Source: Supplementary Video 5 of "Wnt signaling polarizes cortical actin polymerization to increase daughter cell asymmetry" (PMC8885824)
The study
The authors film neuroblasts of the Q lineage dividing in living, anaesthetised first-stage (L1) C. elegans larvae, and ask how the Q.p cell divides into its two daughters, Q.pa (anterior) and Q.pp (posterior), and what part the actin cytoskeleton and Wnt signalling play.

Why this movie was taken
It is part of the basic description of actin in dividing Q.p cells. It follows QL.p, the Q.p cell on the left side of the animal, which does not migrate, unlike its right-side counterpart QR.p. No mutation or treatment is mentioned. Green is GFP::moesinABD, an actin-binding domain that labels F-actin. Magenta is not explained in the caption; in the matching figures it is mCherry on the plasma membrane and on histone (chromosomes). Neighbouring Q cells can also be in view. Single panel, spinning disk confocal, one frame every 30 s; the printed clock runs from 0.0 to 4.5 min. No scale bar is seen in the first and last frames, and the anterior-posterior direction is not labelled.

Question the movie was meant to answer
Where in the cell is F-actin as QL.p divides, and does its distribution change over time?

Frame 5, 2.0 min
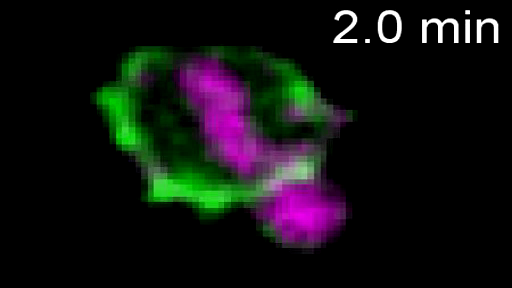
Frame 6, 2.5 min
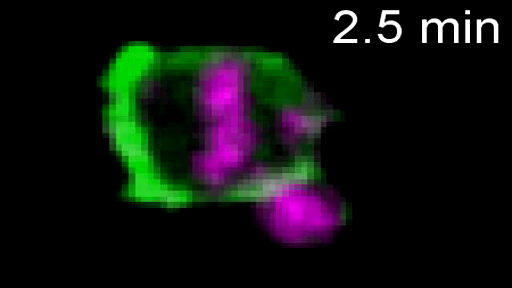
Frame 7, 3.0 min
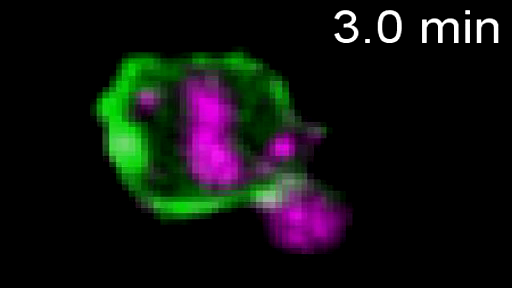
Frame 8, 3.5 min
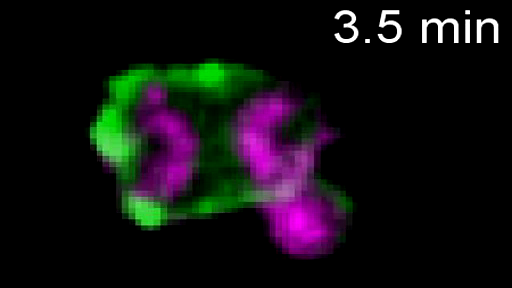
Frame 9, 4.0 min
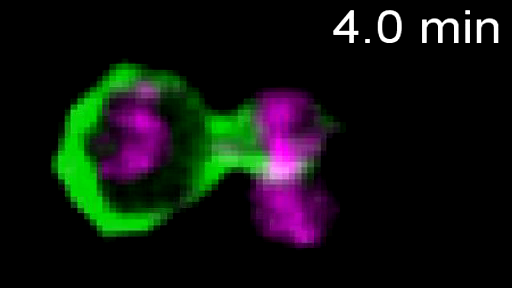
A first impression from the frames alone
A one-sided F-actin crescent forms at metaphase, before any furrow or size difference, and marks the end that becomes the large daughter. In the frames, the bias is mild at 2.0 min, a corner-to-corner crescent at 2.5 min, and stays at the same end through plate, anaphase and furrow stages; that end then bulges and becomes the large daughter. Established work links Q.p asymmetry mainly to a shifted spindle, yet here the plate and midzone lie near mid-cell. Inference: polarised actin polymerisation may enlarge one daughter, possibly oriented by Wnt. A purely contractile crescent would be expected to shrink that end instead.

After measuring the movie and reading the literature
Actin crescent marks the future larger daughter cell
While its chromosomes are still lined up, this dividing worm nerve-precursor cell gathers actin along one end, and that end becomes the bigger daughter cell; this is real, but it is what the source paper already reports and tests.

A dividing QL.p cell makes a large surviving anterior daughter and a small doomed posterior one. The first reader saw F-actin gather at one end at metaphase and proposed that polarised, perhaps Wnt-oriented, polymerisation enlarges that daughter. The observation is right, and the interpretation is the published conclusion. One movie of an untreated cell cannot test the cause; those tests are in the paper.

Seen in 1 of 1 QL.p division: the left/right ratio of the end cortices wanders from 0.7 to 1.5 over frames 1-5, steps to about 2.3-2.5 at frame 6 with the chromosomes in a plate, stays above 2 at frame 7 and reaches about 5 in anaphase. Other settings give smaller but still one-sided values in frames 6-10. Nothing is saturated, and the magenta channel is not enriched on that side. That end becomes a daughter with about 2.5-2.75 times its sister's projected area.

Against the first reader: the plate is not quite central and lies slightly toward the small-daughter end. The paper plots such a displacement for wild-type QL.p. So the crescent precedes the furrow, but not every size difference.

The pattern repeats in the 1 opened wild-type QR.p actin movie, in 6 of 7 frames measured. It is not sustained in the 2 opened perturbed movies, although the wve-1 cell shows a brief anterior stripe at its first frame.

The paper reports all of this. It states about threefold anterior enrichment at the end of metaphase, persisting through cytokinesis, and extends it to QL.p. Supplementary Fig. S1b is this very cell, with arrowheads on the metaphase crescent, and S1e plots ten QL.p cells. WAVE loss removes actin and size asymmetry without changing plate position; uniform VCA, egl-20, lin-17 and apr-1 also reduce both. The mechanics remain inferred: outward pushing is not measured, and in fly SOP cells, where polar branched actin also sets daughter size, the authors favour bending rigidity.

One side finding concerns time. The printed clock gives 30 s per frame, yet the -9, 0 and 3 min panels of Fig. S1b match frames 1, 7 and 9 by eye, implying 90 s, the interval given for the QR.p actin movie. Rates taken from Video S5 should be checked; the order of events is unaffected.

Verdict: real, well described, and the paper's main claim. Nothing new is left.

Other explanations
(1) Spindle displacement alone: for, plate offset here and in Fig. S3c; against, final ratio about 2.5-2.75, and wve-1 loss reduces size asymmetry with unchanged spindle position. Sole cause <5%; contributor, very likely. (2) Branched actin changes cortical stiffness or bending, or displaces actomyosin, rather than pushing: for, fly SOP study; this movie cannot decide; about 45%. (3) Contractile crescent: against, that end expands, and myosin in the QL.p movie is at the furrow with no polar crescent by eye; against my dismissal, nmy-2 mutants do have Q.p size defects; <5%. (4) Left-over migration front: against, QL.p does not migrate and the bias reverses at frame 3; <5%. (5) Imaging artefact: against, no saturation, magenta control, repeat in QR.p; <3%.

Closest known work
PMC8885824 (opened; source paper): same cell, marker, timing, crescent and proposed mechanism, with genetic tests; nothing of the finding is left as new. PMC9928585 (opened by keyword): Drosophila SOP; polar branched actin sets the larger daughter, shown with optogenetics; differs in organism, enrichment in late anaphase, PAR control, and bending rigidity as the mechanics. PMC11125515 (opened by keyword): Q.a and Q.p; NMY-2 not asymmetric in Q.p yet nmy-2 mutants show Q.p size defects; no actin crescent in the passages read. PMC10331462 (abstract only): SCAR/Arp2/3 protrusions at the apical cortex of fly neuroblasts. PMC8484649 (abstract only): Wnt-controlled cortical actomyosin asymmetry in C. elegans EMS.

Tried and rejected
First masks lost the small daughter and cut the cell at frames 5 and 8; that script gave weaker ratios (1.73, 1.75, 2.25 for frames 6-8) and was replaced by one with neighbour exclusion. Area split at frame 8 (5.42) is meaningless: it takes one chromosome set as the plate. Sensitivity: with 40% end zones and contact included, frames 6-10 fall to 2.01, 1.66, 2.89, 2.01, 1.45, still one-sided. Video S4 frame 18 read 0.92-0.96 although an anterior green flange is visible. Video S9 frame 1 shows a visible anterior stripe (1.24-1.27), so wve-1 loss does not remove it wholly at every moment. Video S13 frames 9-10 read 1.23-1.38 and its late masks (0.38-0.57) include part of the neighbour; only the lack of a sustained anterior excess is used. Video S6 (ARX-2) also has bright posterior spots and neighbour contact, so it is not counted as support. Clock match is by eye; the 6 min panel has no matching frame, as expected if it lies one 90 s step after frame 10.

